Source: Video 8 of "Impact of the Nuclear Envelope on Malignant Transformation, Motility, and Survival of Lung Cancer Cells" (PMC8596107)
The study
The authors examine nuclear pore complexes (NPCs) in cancer cells and test what small compounds that relax the NPC permeability barrier do to cancer cells in 2D culture and in 3D spheroids.

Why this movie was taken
It is part of the 3D tests. A spheroid made by the hanging-drop method (about 10,000 cells) from primary pancreatic tumour cells of KPfC mice (mutant K-Ras and p53) is embedded in a desmoplastic-like matrix of collagens, laminin and fibronectin. The medium contains 2% 1,2-trans-cyclohexanediol, an NPC barrier breaker; companion movies show an untreated spheroid and one with 1,6-hexanediol. Single panel, greyscale, with no fluorescent marker described. Filmed at 37 °C, after about 2 h of equilibration in the compound, at a stated 5 min interval. The legend says 20 h, but the printed clock runs from 0 h to 11 h in the frames supplied. Scale bar 200 µm.

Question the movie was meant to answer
How do the spheroid and the surrounding matrix behave over time in the presence of this compound, including any matrix traction or cell invasion?

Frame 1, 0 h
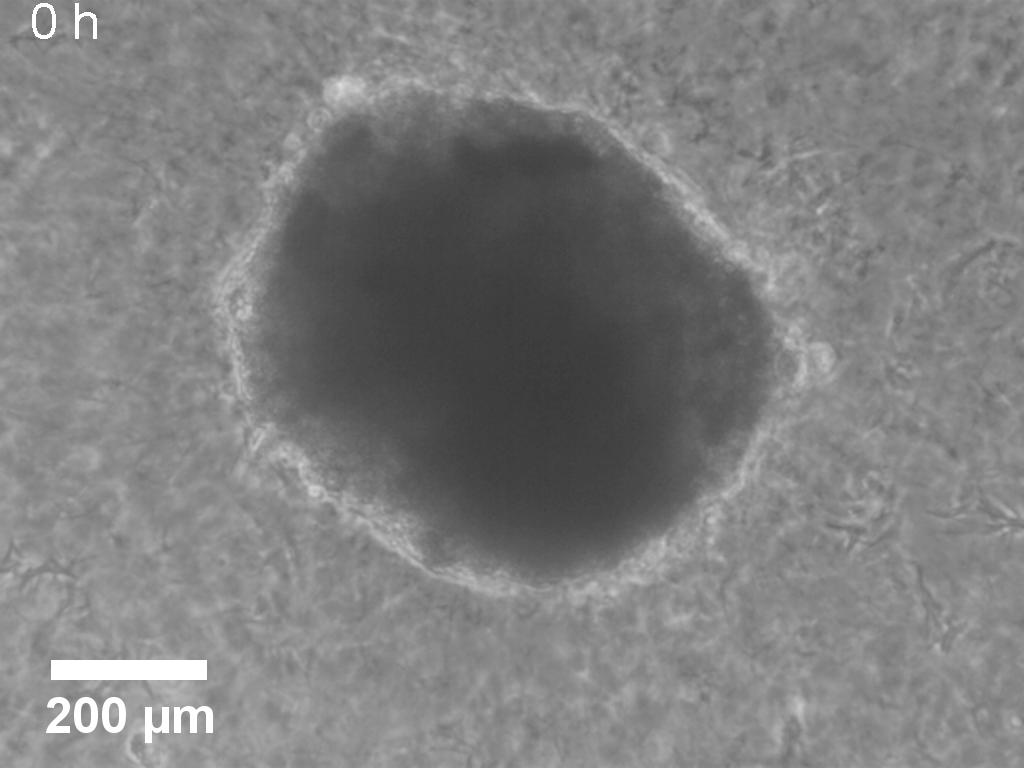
The spheroid is a compact mass of roughly 10,000 mutant K-Ras/p53 pancreatic tumour cells, held together by cell-cell adhesions and embedded in collagens, laminin and fibronectin that mimic the tumour's fibrous stroma. In such matrices, tumour cells typically grip fibres through integrins, pull with actomyosin, align the matrix radially and then crawl out along it. The compound, 1,2-trans-cyclohexanediol, is used to loosen the weak FG-nucleoporin contacts that form the nuclear pore barrier. Leaky nucleocytoplasmic transport could impair the signalling, survival and mechanics behind traction and invasion, although a 2% diol may also disturb other weak interactions in the cell. The film asks whether traction and invasion still occur.

At clock 0 h, after about 2 h in the compound, the spheroid is still cohesive, about 650-750 µm across, with tissue too thick to transmit much light. Its margin is a thin, refractile layer with a few rounded cells or blebs bulging from it; these may be loosely attached or stressed cells. No cells or strands extend into the gel, and the surrounding fibres run in varied directions without a clear radial pattern, so no strong traction has yet been recorded in the matrix. Viability cannot be read without a marker.

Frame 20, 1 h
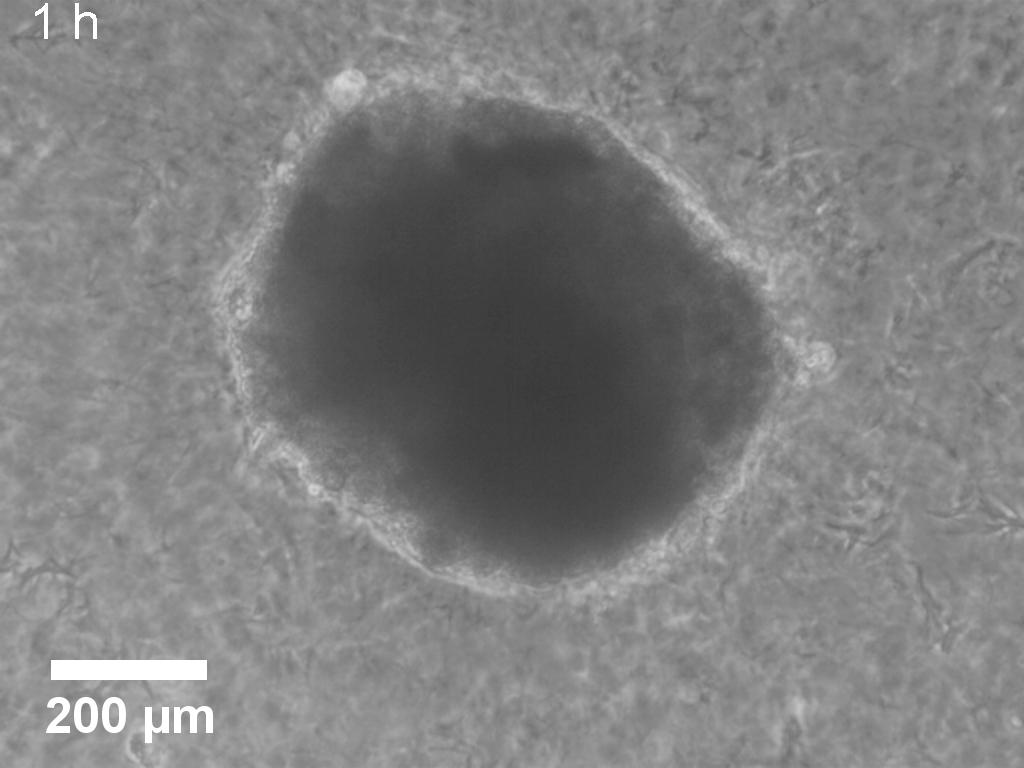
The spheroid remains cohesive and mechanically quiet over about 1.5 h: its outline hardly changes, no cell enters the matrix, and neighbouring fibres stay within a fraction of a micrometre, so the tumour cells are not pulling the gel inward. Fibres act here as passive strain gauges, so net traction is very weak or absent. In the companion untreated spheroid, fibres already run radially at 0 h and the matrix moves inward from the first frames, by roughly 10 µm within this time. A normal start-up lag therefore looks unlikely, although this compares only one spheroid per condition.

Change is confined to rounded bodies on the margin, roughly 30-55 µm across and probably single swollen cells or small clusters. The one on the upper left shoulder becomes more sharply rounded, while a ring-like body just below it gradually loses its outline. On the opposite flank, the bright curved wall between the protruding body and a rounded, darker body beside the spheroid breaks up late, within about 10 min, and the protruding body turns granular. Such an abrupt change fits a membrane giving way or a bleb collapsing in a stressed cell, but no marker reports death. None of these bodies elongates or protrudes along fibres.

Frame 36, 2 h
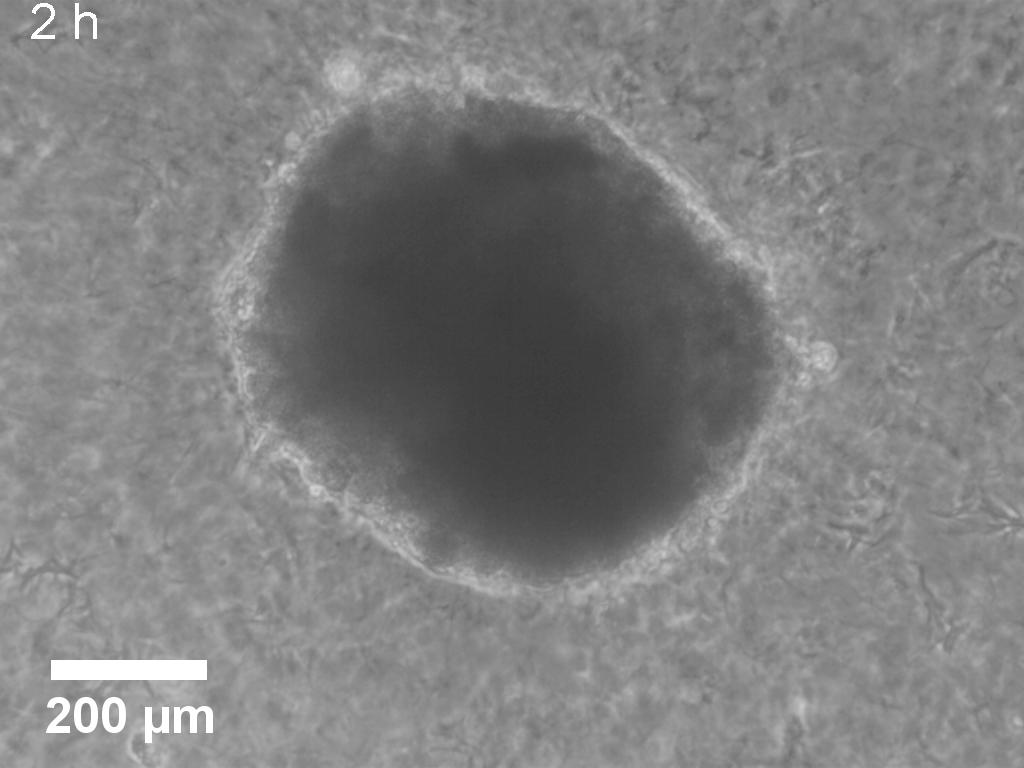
The spheroid still neither pulls visibly on the matrix nor invades it, but its surface is loosening and blebbing in places. The rounded body on the upper left shoulder shifts outward by roughly 15 µm while the fibre bundles beyond the spheroid stay put, so this is real local movement rather than drift. It keeps a smooth, round outline at first, then later throws out an irregular, granular bulge on its outer side that is largely gone within about half an hour, leaving a less crisp body. A second rounded body becomes distinct along the upper margin late in the interval, and the one on the opposite flank becomes smoother and rounder.

A bulge that forms and withdraws is more like blebbing, where pressure lifts membrane off a weakened or tense cortex, than crawling along fibres. Weakened cell-cell or integrin adhesion, or swelling, could help loosen these cells; dying cells also bleb, and there is no viability marker. The core outline hardly changes, so most of the tissue remains cohesive. Continued quiet in the matrix makes weak traction more convincing.

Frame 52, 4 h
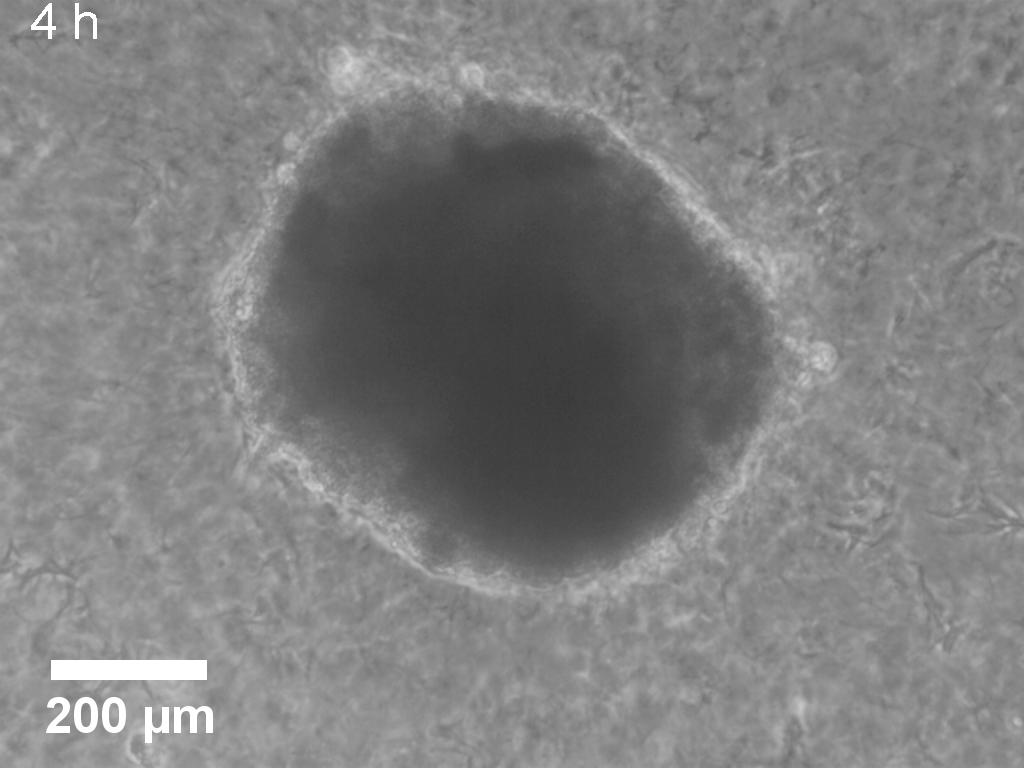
The spheroid stays cohesive and non-invasive through a further 1.3 h, while the cells on its shoulder bleb repeatedly without migrating. The shoulder body pushes out a rounded lobe on its outer side, its outline becomes irregular and granular, and the lobes change shape and position. Its brightest part edges roughly 10 µm further out. The body further along the upper margin becomes rounder and more distinct, whereas the small bodies on the upper left flank and the one on the opposite flank barely change. Because the changes are so local, a uniform focus shift is unlikely, though movement in depth could contribute.

Lobes that come and go suggest cycles of blebbing driven by internal pressure against an unstable cortex. That normally needs some remaining contractility, so these cells may not yet be inert, although dying cells bleb too. Whatever force they make does not reach the gel: fibre bundles keep their positions and bends, with no radial alignment, after about 4 h. That is consistent with weak net contractility or poor integrin coupling under the diol, but the frames cannot tie it to leaky nuclear pores.

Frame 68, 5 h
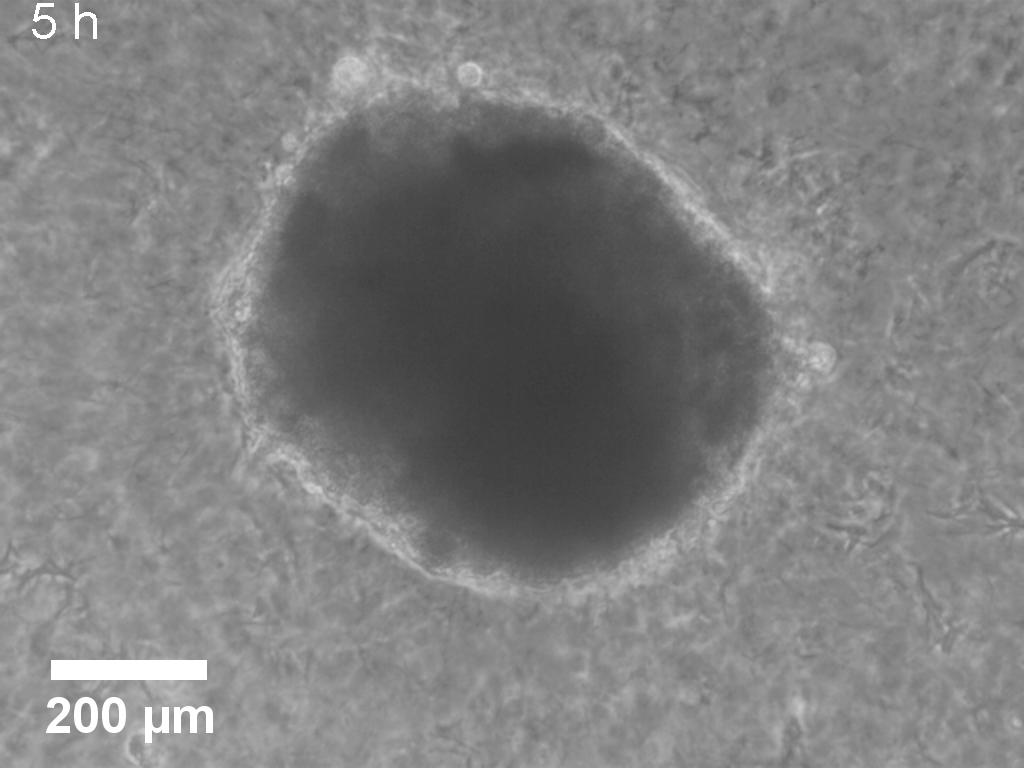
The spheroid remains cohesive and exerts no visible net pull through this fifth hour: its core outline holds, and nearby fibre bundles keep their positions and bends without turning toward it. No cell elongates into the gel, so the surface changes still look like rounding and blebbing rather than invasion.

The body on the upper margin becomes a crisp sphere roughly 30 µm across, while the shoulder body draws in its lobes and regains a rounder outline, slipping only about 8 µm along the margin and no further out. Recovery of a smooth outline favours reversible blebbing, or slight movement in depth, over irreversible breakdown. The small bodies on the upper left flank and the one on the opposite flank stay attached and little changed.

Rounding suggests that cortical tension or swelling outweighs spreading on the matrix, probably because integrin grip is poor. Quiet fibres cannot exclude internal contractility that is not transmitted to the gel, nor do they reveal whether the cells are viable.

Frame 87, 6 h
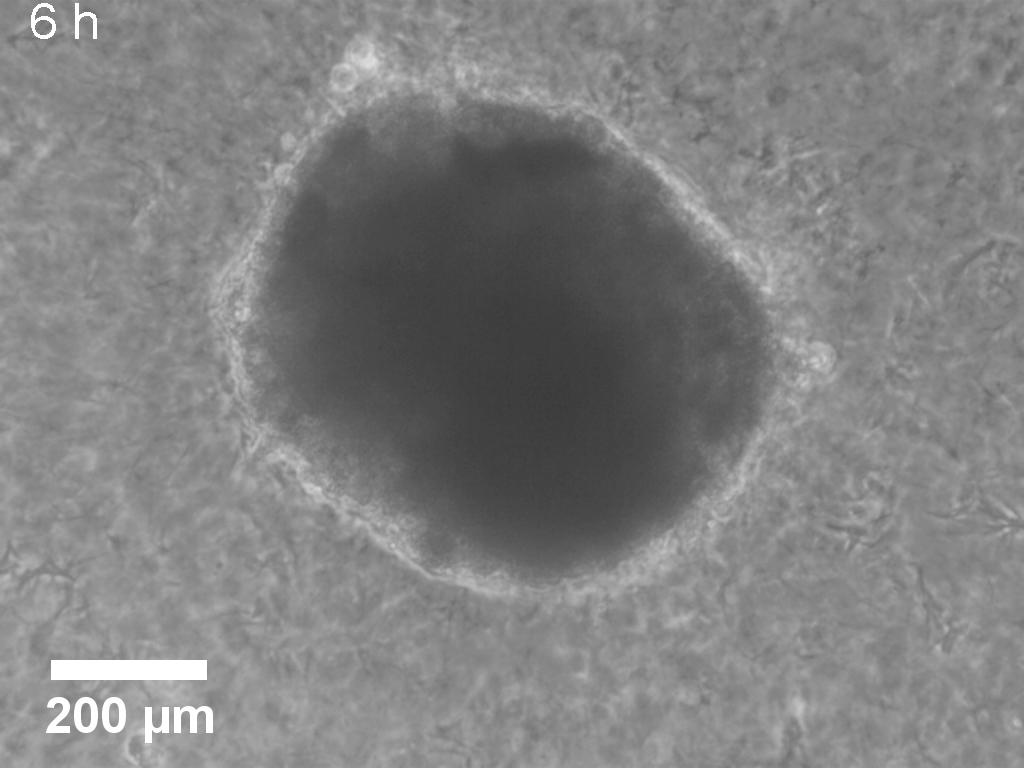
The spheroid's loose surface cells become abruptly unstable while the core stays cohesive, non-invasive and without visible traction. The sphere on the upper margin keeps its crisp rim until past the middle of the interval, then loses it within about 10 min, leaving a faint, irregular patch in the same place. Because the neighbouring margin stays equally sharp, a swollen cell or bleb that collapsed is more likely than a general loss of focus, though local movement in depth remains possible.

The shoulder body changes just as suddenly. It becomes compact, then from one frame to the next, about 5 min apart, its bright mass sits roughly 30 µm away, farther out and along the margin. About 10 min later a separate ring-like sphere, roughly 35 µm across, appears beside it at the site the body left. Nearby fibres neither move nor align, and no tapered protrusion precedes the jump, so rupture, blebbing or release within a loose cluster fits better than crawling.

The body on the opposite flank stays attached, so the instability is local. Poor adhesion and stressed cortices under the diol are plausible causes, but neither cell death nor pore leakage is established.

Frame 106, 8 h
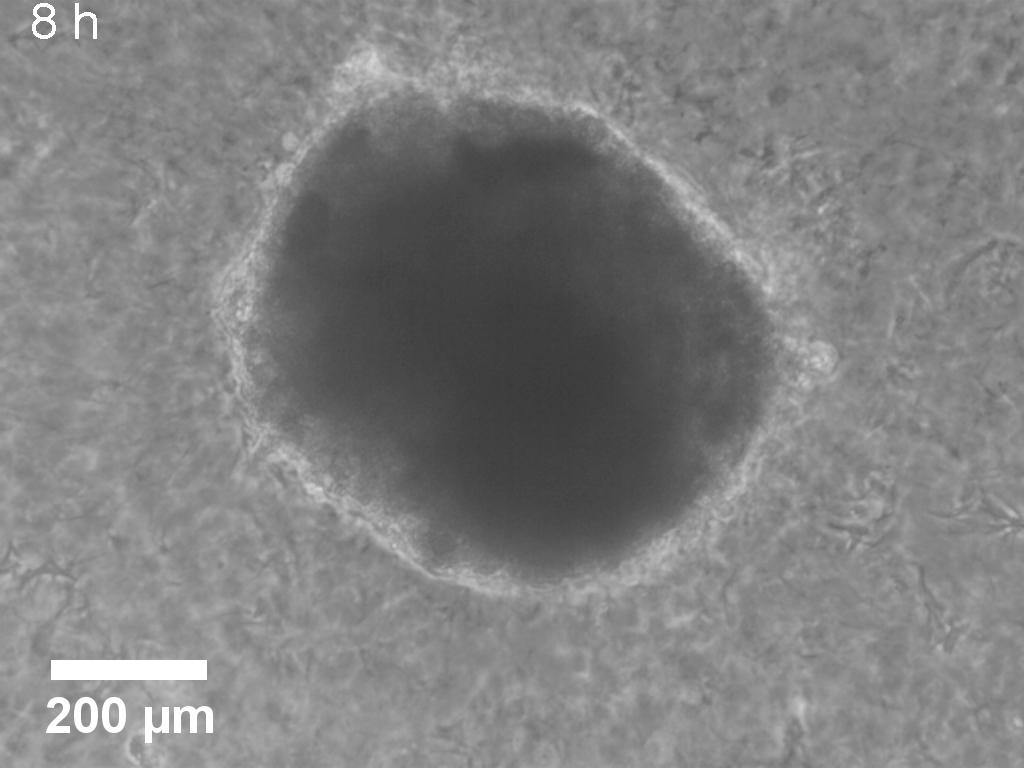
The spheroid's unstable shoulder settles into a granular, irregular cap, while the tissue as a whole stays cohesive and non-invasive. The ring-like sphere beside it loses its crisp rim over roughly the first half hour, but a rounded, granular body remains in the same place, so the cell or cluster has roughened rather than left. Change at the shoulder between frames falls to less than half its earlier level, and the rest of the margin is quieter too. A sharp rim giving way to lasting granular texture, together with fading surface motion, makes partial breakdown or loss of vigour somewhat more likely, though no marker shows death.

Small rounded bodies on the upper left flank persist, and the body on the opposite flank stays attached with little change, so the disruption remains local. Fibre bundles keep their positions and bends, extending the absence of visible net traction to about 8 h. A short start-up lag is now a less convincing explanation than sustained weak contractility, poor matrix grip or lost viability, but the diol's effect still cannot be assigned to nuclear pores.

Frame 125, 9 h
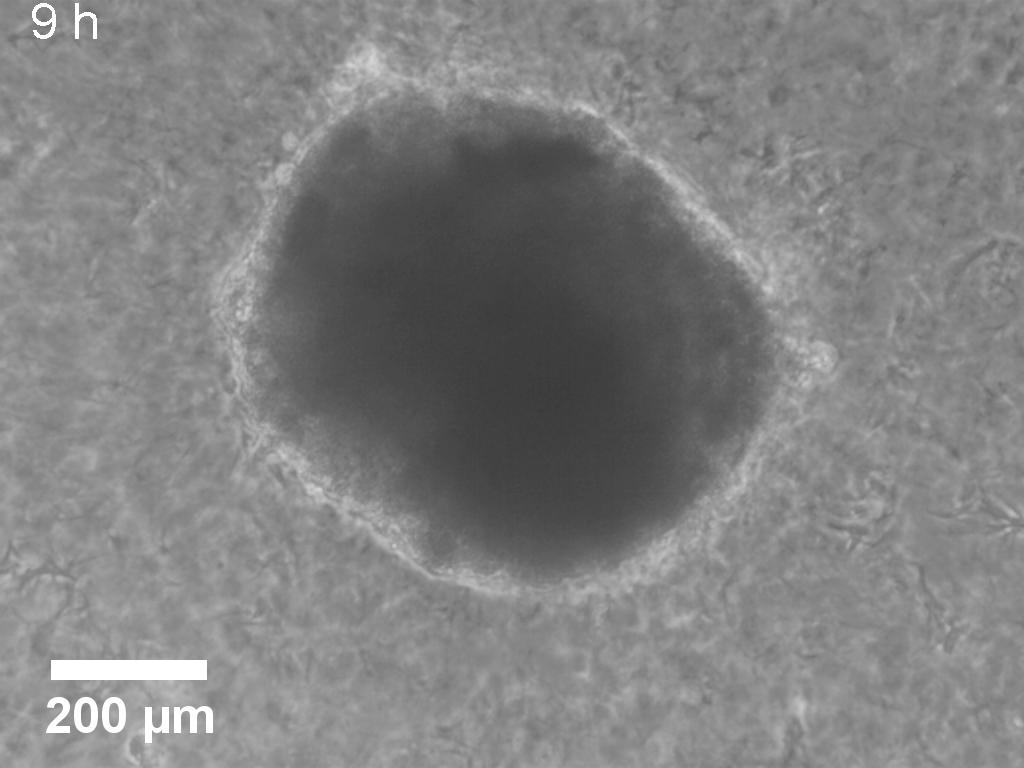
The spheroid is almost static over about 1.5 h, with no cell entering the gel and no fibre bundle shifting or turning toward it. The shoulder cap keeps its granular form, and the small bodies on the upper left flank and the body on the opposite flank remain attached and essentially unchanged. The one small development is at the foot of the cap, where a faint curved rim begins to take shape against the margin late in the interval; it could be a cell rounding or swelling, or one moving slightly in depth.

Surface motion is now at its lowest so far, so the earlier activity did not lead on to progressive shedding or dispersal. Adhesion within the mass still holds, or the surrounding gel keeps it in place. Living cells with suppressed contractility or poor integrin grip could be this quiet, but so could cells that have largely lost viability. Faint changes in shading within the thick core are too small to show tissue clearing or cell death.

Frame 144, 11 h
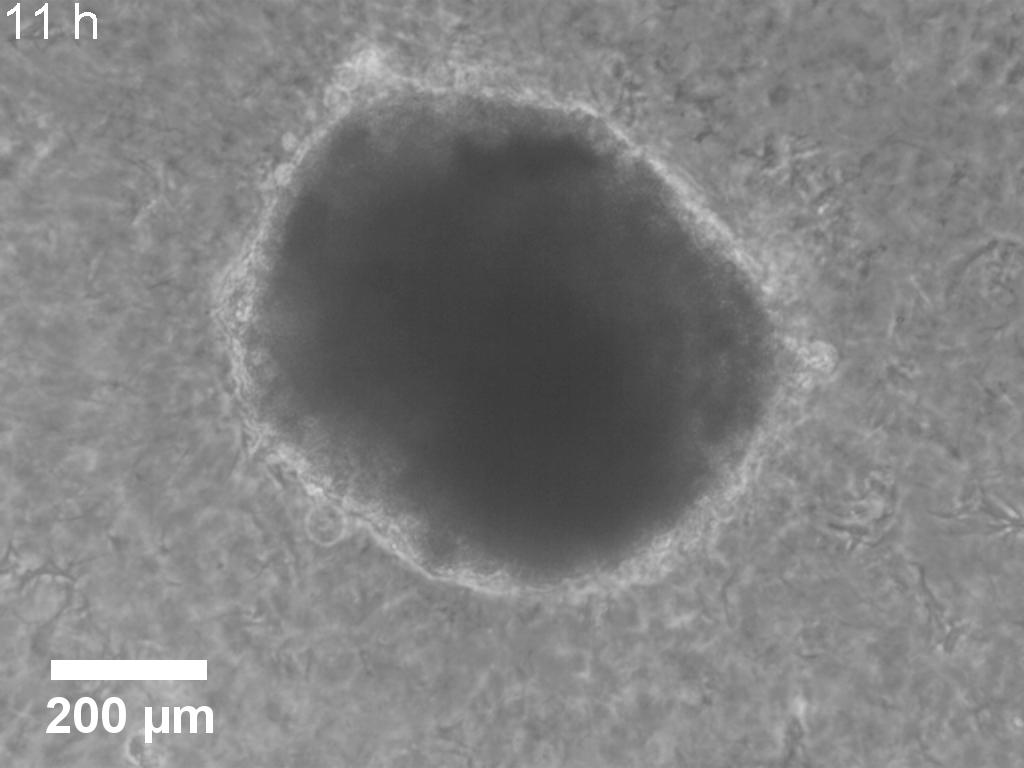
The spheroid remains cohesive, non-invasive and without visible pull: its outline holds and nearby fibre bundles stay in place, the matrix having crept outward by only 1-2 µm since the start, the opposite of traction. One surface cell still changes. At the foot of the shoulder cap, the faint rim sharpens within about 10 min into a round body roughly 33 µm across, which then persists; rounding, swelling or blebbing all fit.

The striking newcomer is probably not a tumour cell. A hollow, thin-rimmed ring, about 50-57 µm across, appears abruptly in the matrix beyond the lower left margin at about 10.6 h, one frame after a brief shadow over that margin. It wanders back and forth: it hovers, jumps roughly 120 µm outward and back, reaches the spheroid's edge about 40 min after appearing, is replaced for one frame by a shadow over the tissue, and is then seen again at the edge. It looks largest when farthest out, as expected if it moves in depth. It sends out no protrusion and displaces no fibres, so a bubble or vesicle drifting above or below the gel fits best, possibly more than one on the same path.

Eleven quiet hours fit suppressed contractility, poor matrix grip or lost viability; separating these, or implicating leaky pores, needs a viability marker.

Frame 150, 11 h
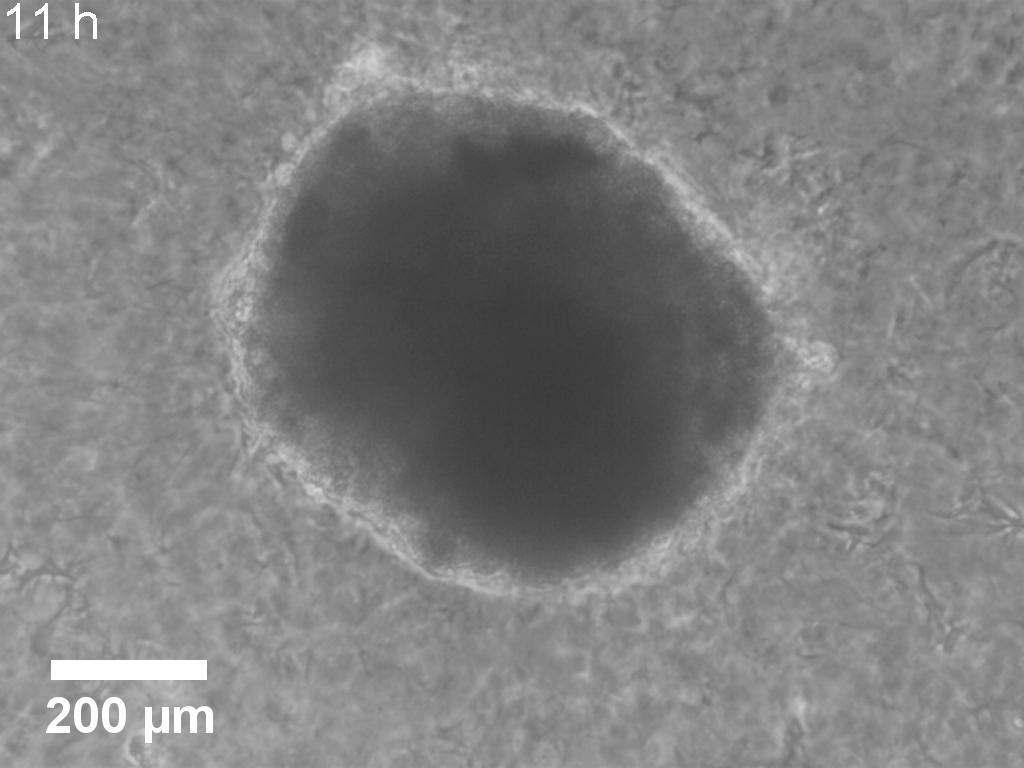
The spheroid stays cohesive, non-invasive and mechanically quiet. Its margin, shoulder cap and attached rounded bodies hold their places, and neighbouring fibre bundles neither shift nor turn toward it. Only a faint rounded outline forms on the upper margin, perhaps a last small bleb or a cell coming into focus. This half hour, within the same clock hour, adds little to the case against visible traction and still cannot separate suppressed contractility or poor matrix grip from lost viability.

The hollow ring at the lower left margin is gone from the matrix in the next frame, about 5 min later, but a faint round shadow then lies just inside the spheroid's edge and fades over the following frame or two. It leaves no fragments, dent in the tissue or disturbed fibres. The object therefore most likely slipped across or beneath the opaque spheroid and out of view, as a bubble or fluid-filled vesicle drifting outside the tissue plane would, rather than joining the mass as a tumour cell. A burst or lysis of a swollen cell is less likely, since something is still there after the rim disappears.

